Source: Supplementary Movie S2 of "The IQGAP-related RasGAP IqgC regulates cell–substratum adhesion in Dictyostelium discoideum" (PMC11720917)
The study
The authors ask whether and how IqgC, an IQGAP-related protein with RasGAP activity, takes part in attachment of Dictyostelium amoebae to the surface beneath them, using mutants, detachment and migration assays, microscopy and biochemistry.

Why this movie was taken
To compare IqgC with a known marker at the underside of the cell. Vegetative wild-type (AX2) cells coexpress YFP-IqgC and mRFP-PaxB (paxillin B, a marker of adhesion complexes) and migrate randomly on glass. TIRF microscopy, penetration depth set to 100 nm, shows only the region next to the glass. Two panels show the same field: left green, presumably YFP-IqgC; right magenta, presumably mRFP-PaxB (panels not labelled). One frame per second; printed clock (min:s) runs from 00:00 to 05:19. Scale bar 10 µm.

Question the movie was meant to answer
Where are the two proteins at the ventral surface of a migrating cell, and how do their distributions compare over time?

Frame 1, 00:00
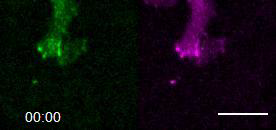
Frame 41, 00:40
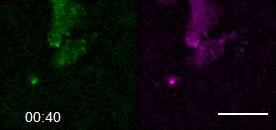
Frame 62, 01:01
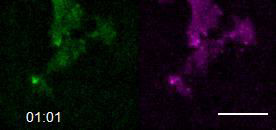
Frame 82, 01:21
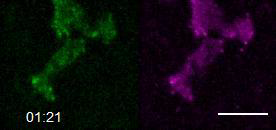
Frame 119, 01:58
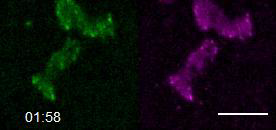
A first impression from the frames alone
Two pre-positioned PaxB foci with almost no IqgC outlive the arrival of membrane and end up at the patch border. Seen: two small PaxB spots about 1.5-2 µm apart appear on bare glass by about 00:09-00:18. They can be picked out at nearly the same places in most sheets to about 01:22-01:31, longer than the 00:08-00:46 given in my notes. The side patch spreads toward them at 00:44-01:01; its lower edge reaches one focus and stops there, while the other stays just outside. IqgC stays near background at both. Inference: these may be a PaxB-only class of contact, or immature adhesions, that mark or pin where a pseudopod settles. Against a simple maturation clock, they do not visibly load IqgC in over a minute, whereas other foci do within about 10 s. A filopodium of the low-IqgC neighbour could also explain them.

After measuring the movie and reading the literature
One paxillin spot stays almost free of IqgC
Of two tiny paxillin spots that formed ahead of a spreading amoeba lobe, one lived about 97 seconds with almost no IqgC while the other gained IqgC once the lobe reached it, and such spots do not stop cell edges more often than nearby places do.

Dictyostelium cells hold on to glass through small stationary foci containing paxillin B. The source paper reports that IqgC joins them about four seconds after PaxB and stays about as long. The first reader saw two PaxB spots, apparently on bare glass, that lacked IqgC and ended at the border of an arriving lobe, and suggested that they might pin it.

The pinning idea was tested and is not supported. For 19 outlying foci later covered by a cell, in this movie and the two YFP-PaxB movies, the edge afterwards lay no nearer than it did for other places covered at the same time. The inner spot, B, does mark the lobe's lowest tip in frames 50-98, but its own score was unremarkable. The outer spot, A, is never reached.

The claim of missing IqgC holds for 1 of 2 spots. A is a real focus: it brightens over about 15 s, stays put, and vanishes near frame 101, after about 97 s. Its IqgC is barely detectable early and undetectable later. When A's own PaxB signal was added to empty green sites at a ratio of 0.5, 25 grey levels were recovered; 4.3 were seen. Of the five brightest isolated foci, A is the only one below 0.1; the others are 0.32 to 0.78. B starts with about a quarter as much IqgC as PaxB and nears the lobe's ratio once the lobe lands.

Outposts of this sort are ordinary. YFP-PaxB movies of wild-type and iqgC-null cells show many, and a review places PaxB at filopodium tips. TIRF shows only the lowest 100 nm, so 'bare glass' may lie under a cell. I infer, without a membrane label, that A and B are footholds of the lobe's cell; a streak links B to the lobe, but a link from A to B is not shown.

Late IqgC loading fits this lobe, whose ratio rises over a minute. It is not general: two other isolated foci show IqgC slightly before PaxB, and another new contact does not rise.

What remains is one focus. It may belong to a low-IqgC neighbour, since the top-left cell has A's ratio, though roughly 18 µm away. Or foci may vary in composition, as published for PaxB with and without vinculin B. No other movie carries both labels, so cause and generality are untested. A membrane label and ratios from many outlying foci would decide.

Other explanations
1. A (perhaps not B) belongs to a low-IqgC neighbour, about 0.3. For: the top-left cell has ratio 0.04-0.11, like A; an object entering at right from about frame 252 has about 0.3-0.45. Against: the top-left cell is roughly 18 µm away and no link to A is visible; the right object appears 150 s after A is gone.
2. A distinct PaxB-positive, IqgC-poor contact class, about 0.15. For: low ratio for a full residence time; published PaxB+/VinB- parallel. Against: 1 of 5 bright isolated foci; B acquires IqgC; 102,62 is intermediate (0.32), suggesting a continuum.
3. Debris, codec or display effect for A, about 0.05. Against: assembly and decay course, positive control, injection recovery. For: A's loss is abrupt (27, 7, 3 in frames 100-102) and the file is visibly block-compressed; static magenta-only spots exist. For C this is plausible.
4. PaxB foci pin pseudopod edges: tested, no excess in 19 foci. The controls are correlated pixels and the test is coarse, so a weak effect is not excluded.

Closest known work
Nearest: PMC10983970 (opened, passages): PaxB-only and VinB-only punctae in Dictyostelium. Same: foci differ in composition; differs: the missing partner is vinculin B, in snapshots. PMC12340833 (opened, passages): PaxB+/VinB- foci live less long; differs: partner, and A had a full lifetime.
PMC11720917 (source, opened): same movie, mean 4 s PaxB lead; no IqgC-poor focus described in what I read.
PMC9197732 (opened, passages): review; PaxB at filopodia tips and long-lived stationary foci, after talin A. No IqgC in the passages read.
PMC12871552 (opened, passages): IqgC review; IqgC comes about 4 s after PaxB and needs PaxB.
PMC6345628 and PMC5651867 (search results only): mammalian filopodial and nascent adhesions.
Left as new: one focus with PaxB and almost no IqgC for a full residence time.

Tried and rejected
Edge pinning: tested on 19 foci, no excess. Debris, for A: rejected by time course. Panel misregistration: about 0.2 px. Weak green sensitivity: rejected by injection and the lower-left focus. First control distribution was inflated by bright pixels (max about 77, probably clock text) and was repeated with tighter limits. 'Outlying foci generally lack IqgC' and 'IqgC generally loads late': rejected by foci 84,81 and 87,72 and contact 118,50. An A-B connecting thread: not shown. 'A and B end together': dropped.

